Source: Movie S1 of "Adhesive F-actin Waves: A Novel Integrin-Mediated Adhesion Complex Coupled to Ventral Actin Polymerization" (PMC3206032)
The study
The authors use live imaging of cultured mammalian cells, mainly the human osteosarcoma line U2OS, to ask whether actin polymerization at the ventral (substrate-attached) cell surface, away from the cell edge, is related to integrin-based adhesion to the extracellular matrix.

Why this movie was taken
It is part of the basic description of the two markers in the same cell, and uses a swapped pair of fluorescent tags as a check on the tags used elsewhere in the study. One U2OS cell expresses F-tractin-GFP (green, labels actin filaments) and αV integrin-tagRFP (red, a fibronectin receptor subunit). No drug treatment is stated; the standard coating was 5 µg/ml fibronectin. Imaging is TIRF, which lights only about the lowest 150 nm of the cell. Top left: F-tractin alone, grey. Top right: integrin alone, grey. Bottom left: merge, with a box. Bottom right: the boxed region enlarged. One frame every 20 s, clock 00:00 to 15:00 (min:s), 46 frames. Scale bars 10 µm.

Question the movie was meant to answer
How do the F-actin and integrin signals at the ventral surface change over time, and how, if at all, are they related in space and time?

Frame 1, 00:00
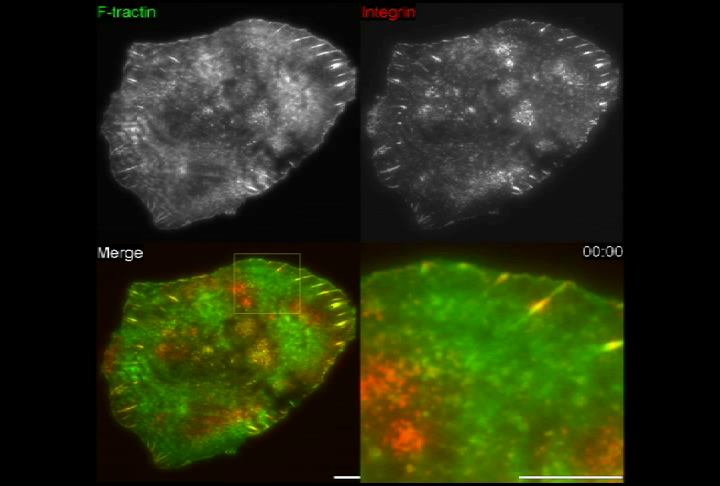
This spread U2OS cell holds its fibronectin substrate through two kinds of integrin organisation while an actin network covers its ventral cortex. αV integrin pairs with a β subunit to bind fibronectin outside the cell. Inside, adaptors such as talin and vinculin (not labelled here) link it to actin, so myosin-driven tension can pull on the matrix. At the cell margin this coupling is already mature: short focal adhesions, oriented roughly perpendicular to the edge, carry both integrin and F-tractin, and in the enlarged region a thin actin bundle extends along one of them.

Away from the edge the relation is looser. F-actin forms broad, cloudy patches several micrometres or more across, probably dense cortical meshwork rather than stress fibres. Integrin gathers there in clusters of small puncta, which could be small adhesions, clustered receptor or vesicles near the membrane. In the enlarged region, the integrin-rich patches lie beside the actin-rich zone, where F-tractin is weaker; elsewhere, as in a cluster near the cell centre, both are present.

TIRF also brightens membrane lying closer to the glass, but that alone would raise both markers together. One frame cannot show whether these territories are fixed, exclude each other, or succeed one another in time, which is what the movie tests.

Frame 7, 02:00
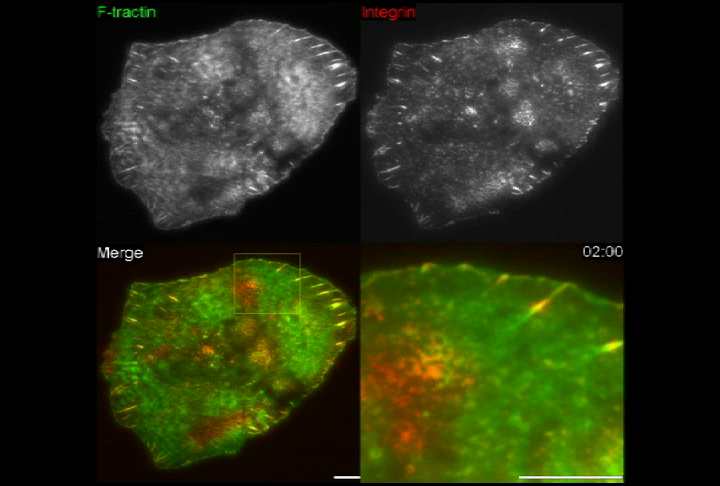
The ventral cortex is remodelling within two minutes: actin territories shift, and αV integrin builds up inside the edge of actin-rich cortex before the actin there leaves. In the enlarged region, integrin puncta brighten where F-actin borders the older integrin patch. They carry both markers by about 00:40, while F-tractin is still at its strongest, and become integrin-dominated as it starts to weaken after about 01:40. The cluster stays in place while its composition changes, and older puncta behind it dim, so the patch advances a few micrometres by gain at one side and loss at the other rather than by sliding.

The same arrangement is larger along the margin across the cell from this region. A broad integrin band lies behind an actin front there, and both shift toward the edge, the integrin by about 3 µm. The reverse occurs near the adhesion-rich margin, where actin spreads over a fading integrin cluster. Opposite marker changes argue against membrane height alone. Integrin clustering thus starts in cortex already rich in actin, perhaps through talin or vinculin; local activation or vesicle delivery could also explain it, and order does not prove cause. Peripheral focal adhesions barely change.

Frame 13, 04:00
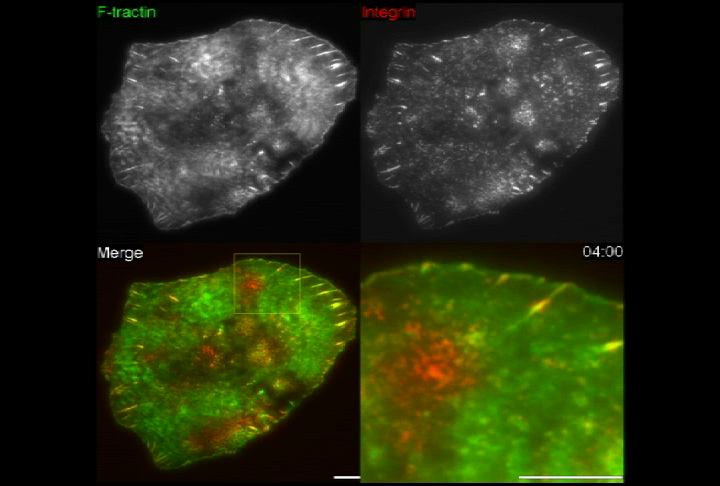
The ventral actin network keeps redistributing, and integrin clusters outlast the actin that accompanied them. In the enlarged region, F-tractin drains from the mixed puncta reported earlier, leaving them integrin-dominated in place by about 03:00-04:00, while the oldest puncta behind them continue to dim. Just ahead, on the actin-facing side, a small new cluster carrying both markers emerges from about 03:00, so the advance is being repeated step by step.

The cell centre supports the same order: a cluster that held both markers loses much of its F-tractin, while its integrin weakens but persists. Close by, a compact actin-rich structure condenses by 04:00 and is starting to gain integrin. Along the margin across the cell, the integrin band moves on toward the edge at about 1 µm per minute, occupying ground its actin front held two minutes earlier. Toward the adhesion-rich margin, the inner part of the broad actin territory fades as integrin puncta within it become more conspicuous, and another actin patch brightens on the opposite side of the enlarged integrin patch, so bleaching alone cannot explain these losses.

Probably, actin filaments disassemble faster than matrix-bound integrins disperse, with actin perhaps helping to seed the clusters. Peripheral focal adhesions keep both markers, suggesting sustained actin coupling there.

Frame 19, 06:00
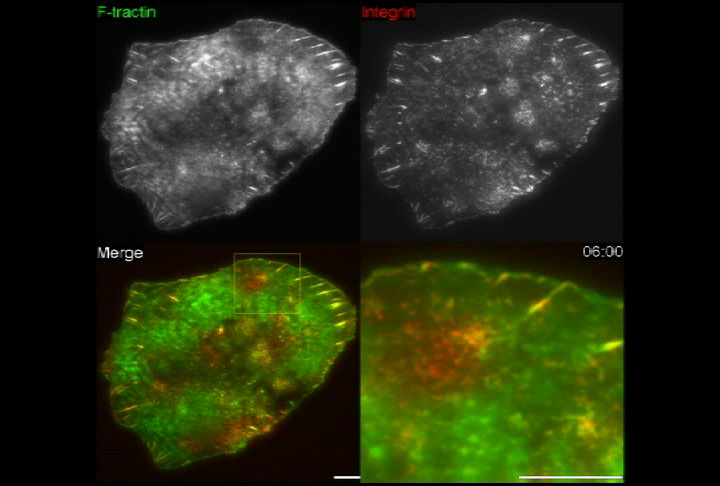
The seeding sequence is running again, and this time both ends of it are visible. In the enlarged region, the small mixed cluster that emerged around 03:00 holds its position while its composition shifts from F-tractin-rich at 04:00, through balanced at about 05:00, to integrin-rich by 06:00. The conversion therefore takes about three minutes, and integrin does most of its rising before F-tractin falls. Meanwhile the older integrin core dims, and F-actin spreads onto ground at its trailing edge, away from the cell margin, so actin may reoccupy surface as integrin clusters disperse.

A separate mixed cluster gathers integrin from about 04:00-05:00 inside the actin territory toward the cell interior, where F-tractin is still near its maximum. Clusters can therefore form within actin-rich cortex, not only by extension of an old patch. The compact structure at the cell centre becomes integrin-rich as its F-tractin begins to drop, and along the margin across the cell the integrin band follows its actin front closer to the edge. Probably actin-linked adaptors help gather or stabilise matrix-bound αV integrin, which then outlasts the filaments, though integrin delivery or activation on a separate schedule remains possible. Most peripheral focal adhesions stay unchanged.

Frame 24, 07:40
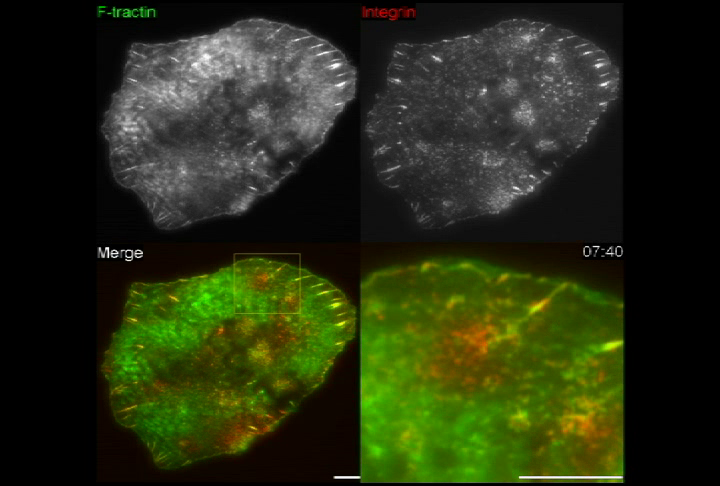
The ventral cortex takes another step of the same cycle, with the front and the rear of the patch changing together. In the enlarged region, the leading mixed cluster becomes integrin-dominated by about 06:40-07:00. From 07:00 a small F-tractin-rich cluster containing some integrin condenses just ahead of it, near the inner end of the actin bundle leading to the focal adhesion. Behind, the oldest integrin puncta disperse while F-actin moves in from the trailing side, so the patch is shorter and displaced without its puncta sliding. This strengthens the idea that actin reoccupies vacated surface.

Deeper in the cell, the separate mixed cluster turns integrin-rich as its F-tractin now thins, and another small mixed cluster appears beside it from about 07:00. At the margin across the cell, the actin front has reached the edge with the integrin band a few micrometres behind, and the margin there is pushing outward by a micrometre or two, so this front probably also drives local protrusion. New clusters keep arising in actin-bearing cortex, perhaps because filaments help concentrate adaptors that stabilise bound αV integrin. Whether actin is required remains untested here. Most peripheral focal adhesions persist with both markers.

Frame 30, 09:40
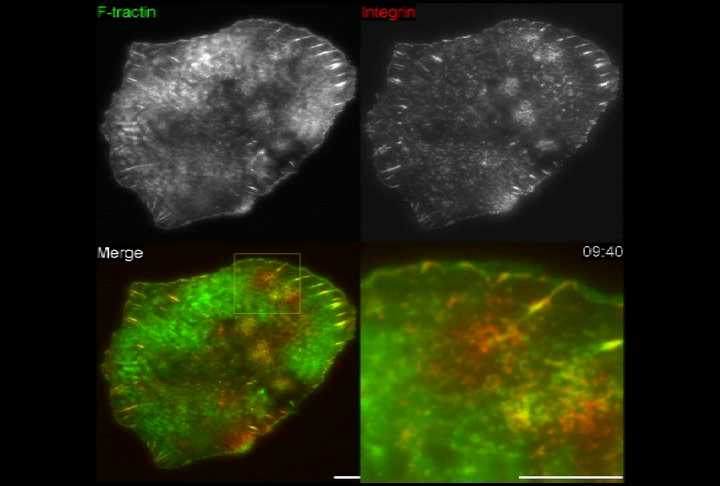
The ventral cortex completes another actin-to-integrin conversion and starts a much larger one. In the enlarged region, the cluster that condensed at the inner end of the actin bundle keeps its position, passes through a balanced stage at about 08:20-09:00, and is integrin-dominated by 09:40. That again takes about two to three minutes, so the delay looks repeatable. The older integrin core behind it dims and spreads into loose puncta, although actin makes no clear further advance there.

Deeper in the cell, the small mixed cluster expands from about 08:20, and a network carrying both markers fills the gap between it and the neighbouring integrin-rich patch. Integrin is therefore gathering at many sites together, probably where shared adaptors or locally activated receptors hold it. Across the cell, the actin territory near the adhesion-rich margin withdraws from the interior and intensifies along the flank. At the margin opposite the enlarged region, the actin front is squeezed into a narrow rim at the bulged edge, with the integrin band directly behind it; since 00:00 that band has travelled about 10 µm. Ordered movement of both markers fits a travelling zone of assembly and disassembly better than bleaching, while the peripheral focal adhesions persist.

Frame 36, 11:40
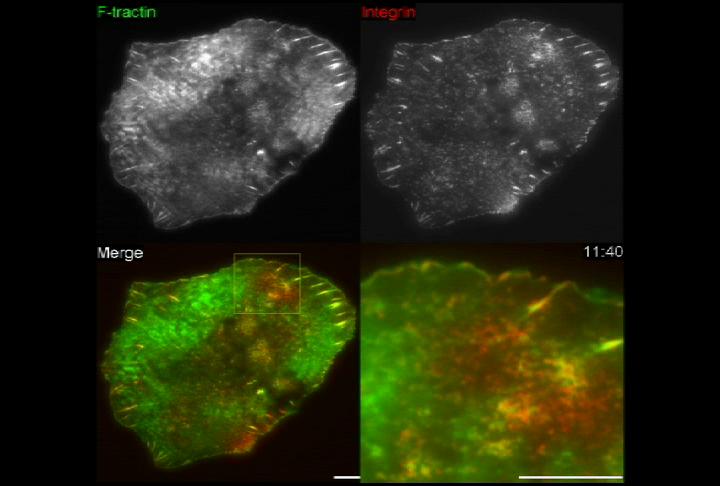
The large mixed network has now converted, and the ventral cortex is already starting clusters beyond it. In the enlarged region, αV integrin gathers through the network while its F-tractin thins from about 10:20, leaving much of it integrin-dominated by 11:40. On its side nearer the focal adhesions, a second mixed cluster condenses from 10:00 to 10:40, still rich in actin, then begins to shift toward integrin. Deeper in the cell, small mixed clusters sharpen where actin had been diffuse. The cluster at the inner end of the actin bundle, converted by 09:40, keeps losing F-tractin but holds its integrin on a plateau, so integrin retention does not need sustained dense actin.

At the margin opposite the enlarged region, the actin rim collapses and the integrin band, now at the edge, is left behind, completing the sequence on the scale of a whole wave. The actin territory along the adhesion-rich flank dims slightly after its earlier gain. At the inner edge of the signal-poor gap near the flank, a compact actin-rich structure that had flickered before brightens strongly and integrin becomes conspicuous at it, probably a new adhesion. Recurrence at separate sites suggests a local assembly programme, perhaps adaptor-mediated, though causality remains untested.

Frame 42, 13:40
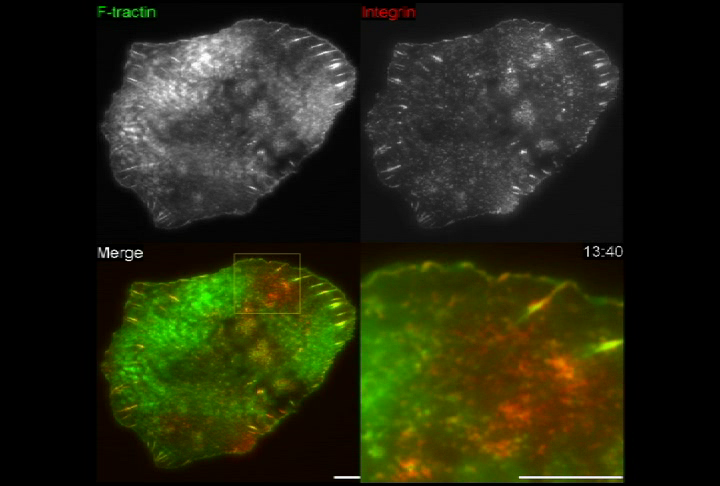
The ventral cortex is now mostly finishing conversions: several clusters lose actin nearly together, while αV integrin stays behind. In the enlarged region, the cluster nearer the focal adhesions, which condensed at 10:00-10:40, is still mixed at 12:20, shifts by 12:40-13:00 and is integrin-dominated by 13:20-13:40, again roughly three minutes after it formed. The small clusters deeper in the cell follow, one of them on ground that held the integrin patch at 00:00, so a site can be used twice. The older integrin near the inner end of the actin bundle now fades, several minutes after its actin began to thin.

The compact structure beside the signal-poor gap loses much of its F-tractin while its integrin persists, unlike the peripheral focal adhesions, which retain both markers. Inward of the adhesion-rich margin, actin returns to cortex it had left at about 06:00-08:00, where integrin puncta have since faded. In the cell's opposite half, actin thins near the margin and a small cluster carrying both markers emerges there, while the older integrin band at the edge weakens. Filament turnover is probably faster than integrin release from fibronectin, but this order alone cannot show that actin causes clustering.

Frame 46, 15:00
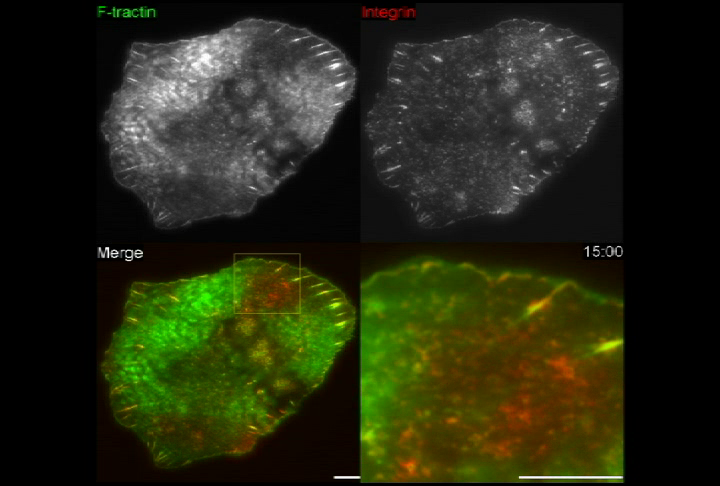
The ventral cortex is now in the late phase of the cycle, with αV integrin dispersing from sites that actin left earlier. In the enlarged region, the cluster nearer the focal adhesions, converted by 13:40, dims in place faster than bleaching can explain, and the integrin core beside it loosens into weaker puncta. The compact structure beside the signal-poor gap also loses part of its integrin, after its F-tractin. Loss of actin coupling may let these receptors unbind and disperse, though internalisation is equally possible.

A new round starts at the actin border: from about 14:00-14:20 a small branched cluster, F-tractin-rich at first, sharpens and gains integrin as the surrounding actin thins. In the opposite half, the small mixed cluster seen at 13:40 becomes integrin-rich by 15:00, and actin keeps refilling cortex inward of the adhesion-rich margin. Three central clusters also stand out in F-tractin, but both markers mark them, so closer membrane could contribute. Peripheral focal adhesions persist.

Over 15 minutes, ventral actin and integrin are linked mainly by sequence: actin, overlap, integrin alone, then dispersal, with actin able to return. This fits actin promoting adhesion but cannot prove it without perturbation.

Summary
The U2OS cell holds fibronectin through stable peripheral focal adhesions and transient αV integrin clusters under a moving ventral actin network. Peripheral adhesions mostly keep both markers throughout, whereas the cortex between them turns over within minutes. In the boxed region, integrin gathers in place at the edge of actin-rich cortex, and F-tractin then drains away. Clusters repeat this from about 00:00, 03:00, 07:00 and 10:00, each taking roughly two to three and a half minutes to become integrin-dominated. The integrin zone advances by new clusters forming ahead and old ones dispersing behind, without puncta sliding. A larger mixed network fills in from 08:20, converts by 11:40 and is loosening by 15:00. The same order travels as a wave near the opposite margin: an integrin band moves about 12 µm at about 1 µm per minute behind an actin front, which reaches the edge as the margin bulges outward. Some ground is used twice. Probably actin-linked adaptors such as talin or vinculin help gather matrix-bound integrin, which outlasts the faster-turning filaments.

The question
The movie answers this partly. Ventral F-actin and integrin are related mainly as a sequence of actin, overlap, integrin alone, then dispersal, so a single frame can make them look mutually exclusive. Where integrin rose strongly across the cell, F-tractin was already high, stayed high until integrin was about half risen, then fell by roughly 40%; the integrin peak came about three minutes after the actin maximum. The boxed region shows this best at 03:00-06:00, 07:00-09:40 and 10:00-13:40. Opposite marker changes argue against membrane height or bleaching alone, although whole-cell integrin signal does drop by about a quarter while F-tractin stays steady. A companion movie with reversed tags gives the same order, with actin leading by about a minute, and another has Arp3 leading by just over a minute, so one tag pairing is unlikely to create it. Not every site follows the sequence, and without perturbation the movie cannot show that actin causes clustering or that every cluster is adhesive.

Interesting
1. Three central integrin clusters stay in place from 00:00 to 15:00, with F-tractin changing by about a quarter at most. They could be membrane held close to the glass or long-lived adhesions. Reticular adhesions, which in other work contain αvβ5, lack talin and can outlast focal adhesions, are one candidate, though fibronectin suppresses them (PMC10225744). A membrane marker, interference reflection in this same cell, and vinculin or clathrin labelling would separate these.

2. Nearly all peripheral focal adhesions persist while nearby actin territories rise and fall, so tension or maturation may shield them. I am confident of the persistence, not the cause. Mild myosin inhibition, with integrin photobleaching to measure exchange, would test it.

3. Actin returns to converted ground after very different delays: about three to six minutes at some sites, including inward of the adhesion-rich margin, but not within eight minutes at the 03:00 cluster. Cortex may need a recovery period, as in excitable models where filaments inactivate their own nucleators (PMC7850500). This is tentative; longer imaging with local optogenetic Rac activation at different delays would test it.

